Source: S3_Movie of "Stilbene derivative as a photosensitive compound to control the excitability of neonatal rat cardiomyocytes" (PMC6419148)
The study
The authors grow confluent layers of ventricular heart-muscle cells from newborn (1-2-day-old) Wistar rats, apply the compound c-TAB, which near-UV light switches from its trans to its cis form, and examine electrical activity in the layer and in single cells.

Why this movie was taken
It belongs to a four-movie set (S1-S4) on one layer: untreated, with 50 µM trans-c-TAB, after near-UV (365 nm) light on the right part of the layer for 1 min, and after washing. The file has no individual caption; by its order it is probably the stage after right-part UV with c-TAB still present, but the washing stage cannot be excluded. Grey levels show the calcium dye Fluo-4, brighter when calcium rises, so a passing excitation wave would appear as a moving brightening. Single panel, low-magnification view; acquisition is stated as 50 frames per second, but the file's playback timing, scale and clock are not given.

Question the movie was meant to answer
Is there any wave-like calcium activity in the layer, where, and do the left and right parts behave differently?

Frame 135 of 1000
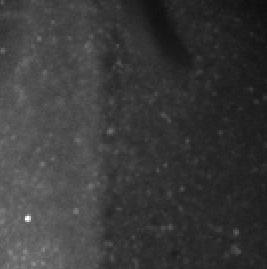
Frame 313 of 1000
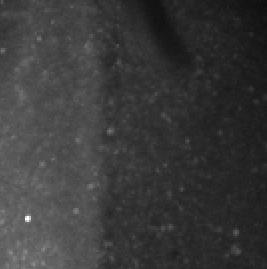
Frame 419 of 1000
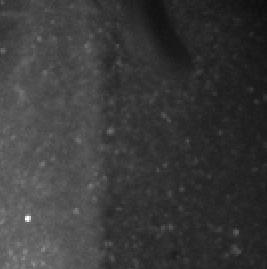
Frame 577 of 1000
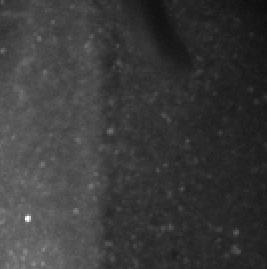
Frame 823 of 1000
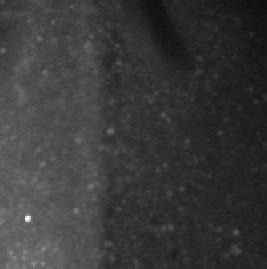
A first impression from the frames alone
Wave extent may follow a three-beat cycle: large, absent, small, repeated twice. Seen (measured in the notes): in the upper left, beats 2-7 run large (185, reaching the left edge), absent (321), small (457), large (593), absent (729), small (865). Both large waves are followed by an upper-left failure, and the small wave at 457 is followed by a success. The upper left never fails twice in a row. The patch's calcium rise hardly differs across beats, so the order would lie in conduction. Inference: recovery in the exit zone may depend on how much tissue fired on the previous beat, nesting a 3-beat rhythm inside the patch's 2:1 response. This would be deterministic, where the notes invoked only marginal excitability. Caveats: the pattern was found after the fact in six beats; beat 1 stayed in the patch, where the cycle predicts a small wave; the two absent beats differ, because 321 also involved the middle left.

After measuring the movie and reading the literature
Heart-cell layer's upper left skips some beats
In one heart-cell layer reported as silenced, a central patch still fires on every second pacing step and 4 of its 7 beats spread to the upper left, but the proposed three-beat cycle does not fit the first beat or the measured sizes, and seven beats are too few to rule out chance.

The tests this claim most needs, a long recording and a changed pacing interval, cannot be run here. The history test that can be run is inconclusive: upper-left failure follows 2 of 3 successes and 0 of 3 failures (p = 0.20); pooling S1 gives 4 of 7 against 0 of 5 (p = 0.07), but S1 waves arise in different places.

What is seen is real. A central-left patch fires seven times, 136 frames apart. An upper-right spot rises at 14 of 14 steps of 68 frames, and the patch answers 7 of them. Of the seven patch beats, four spread to the upper left, in the order fail, spread, fail, spread, spread, fail, spread. Spread beats rise 0.57-0.76% against a null scatter of 0.03%, and off-beat maps are blank.

The three-beat cycle fits only beats 2-7, and only by whether the left edge fires late. Upper-left areas for beats 2, 4, 5 and 7 are 1463, 1392, 1079 and 1531 pixels, so a 'large' beat is the smallest. Total area does not separate beat 5 from the 'small' beats across thresholds. Beat 1 is absent where small is predicted, and absent beats are followed by both large and small ones. On beat 3 the left edge fires with the patch rather than after it.

The best reading is intermittent conduction at a slowly recovering exit, at about even odds. For it, the second of two successive spreads is weaker at the exit (0.75 against 0.97-1.30) before a failure, and in S1 the delay grows from about 18 to 30 frames and then conduction fails. Against it, S3 shows no growing delay, beat 2 is not weak before its failure, and another S1 run has a shrinking delay. Independent failures would avoid adjacency in 38% of simulated runs, so chance stands.

Other movies add little. S1, before drug, skips the upper left on 2 of 7 beats, with only five beats comparable. S2, under drug, has no beats in a whole-field search that does find them in S1 and S3. S4 has one beat; S6 and S16 are not comparable. No movie repeats the cycle.

The paper does not report this. Figure 3C is black, Table 1 says blocked, and the supplement says not restored; Figures 4 and 5 show other layers. The nearest paper opened describes 2:1 and 3:2 block in a paced model cable near threshold. What remains is one small instance in one layer; its cause, and any role of the drug or light, are untested.

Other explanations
1) Independent chance conduction near threshold, about 30%. For: with success 4/7, no adjacent failures arises in 38% of simulated runs (29% given three failures); history p = 0.20. Against: weaker beat 5 before failure; lengthening in S1 beats 4-6. Not excluded.
2) Deterministic three-beat cycle in wave extent (the reader's), about 6%. For: beats 2-7 by left-edge reach. Against: beat 1, no stable size difference, absent followed by both large and small.
3) Failure set by total tissue fired on the previous beat, about 6%. For: at 0.6% the two largest prior areas precede the two testable failures (1/15, post hoc). Against: at 0.8%, 3821 precedes success and 3741 failure.
4) Failure set by variation in how the stimulus captures tissue, about 6%. For: early left-edge firing on beat 3, larger patch on beat 2. Against: beats 1 and 6 fail with ordinary patches.
5) Imaging artefact, about 2%: blank off-beat maps and signals roughly 20 times null sd argue against.

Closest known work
NEAREST OPENED: PMC2720971 (passages opened). A paced model cable near critical excitability gives 2:1, 3:2 and 4:3 block. Same: N:M block in a weakly excitable paced medium. Different: one-dimensional simulation. Left as new: only one instance in a drug-treated rat monolayer described as silent, with 4 of 7 patch beats passing an exit; no new mechanism is shown.
PMC4935945 (passages opened): model with every second wave blocked at a heterogeneity, and cited block in dog Purkinje fibres. Different: mainly simulation; no mixed 2:1/3:2 in passages read.
PMC4452796 (passages opened): rat monolayer calcium mapping, spontaneous activity and changing initiation sites; no matching block in passages read.
PMC4807758 (abstract only): azoTAB acts on ion currents in neonatal rat cells; no beat pattern in the abstract.
PMC3340354 (abstract only): block induced by high-frequency current, a different mechanism.

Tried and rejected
Size grading by UL and total area at several thresholds: not stable. Previous-area rule: one threshold only. History dependence: p = 0.20 in S3, 0.07 pooled. Delay lengthening in S3: none. In S1: lengthening in one run, shortening in another. Off-beat response in patch, UL, left edge: none. First pacing-spot boxes were misplaced, corrected in a check. Plot of other movies failed once, redone. S2 was first tested only in boxes; the whole-field search with positive controls also finds no beats. S6 and S16 gave nothing comparable. My first report overstated S1 as a repeat and said failures come only after successes, although beat 1 has no known predecessor; both are corrected.

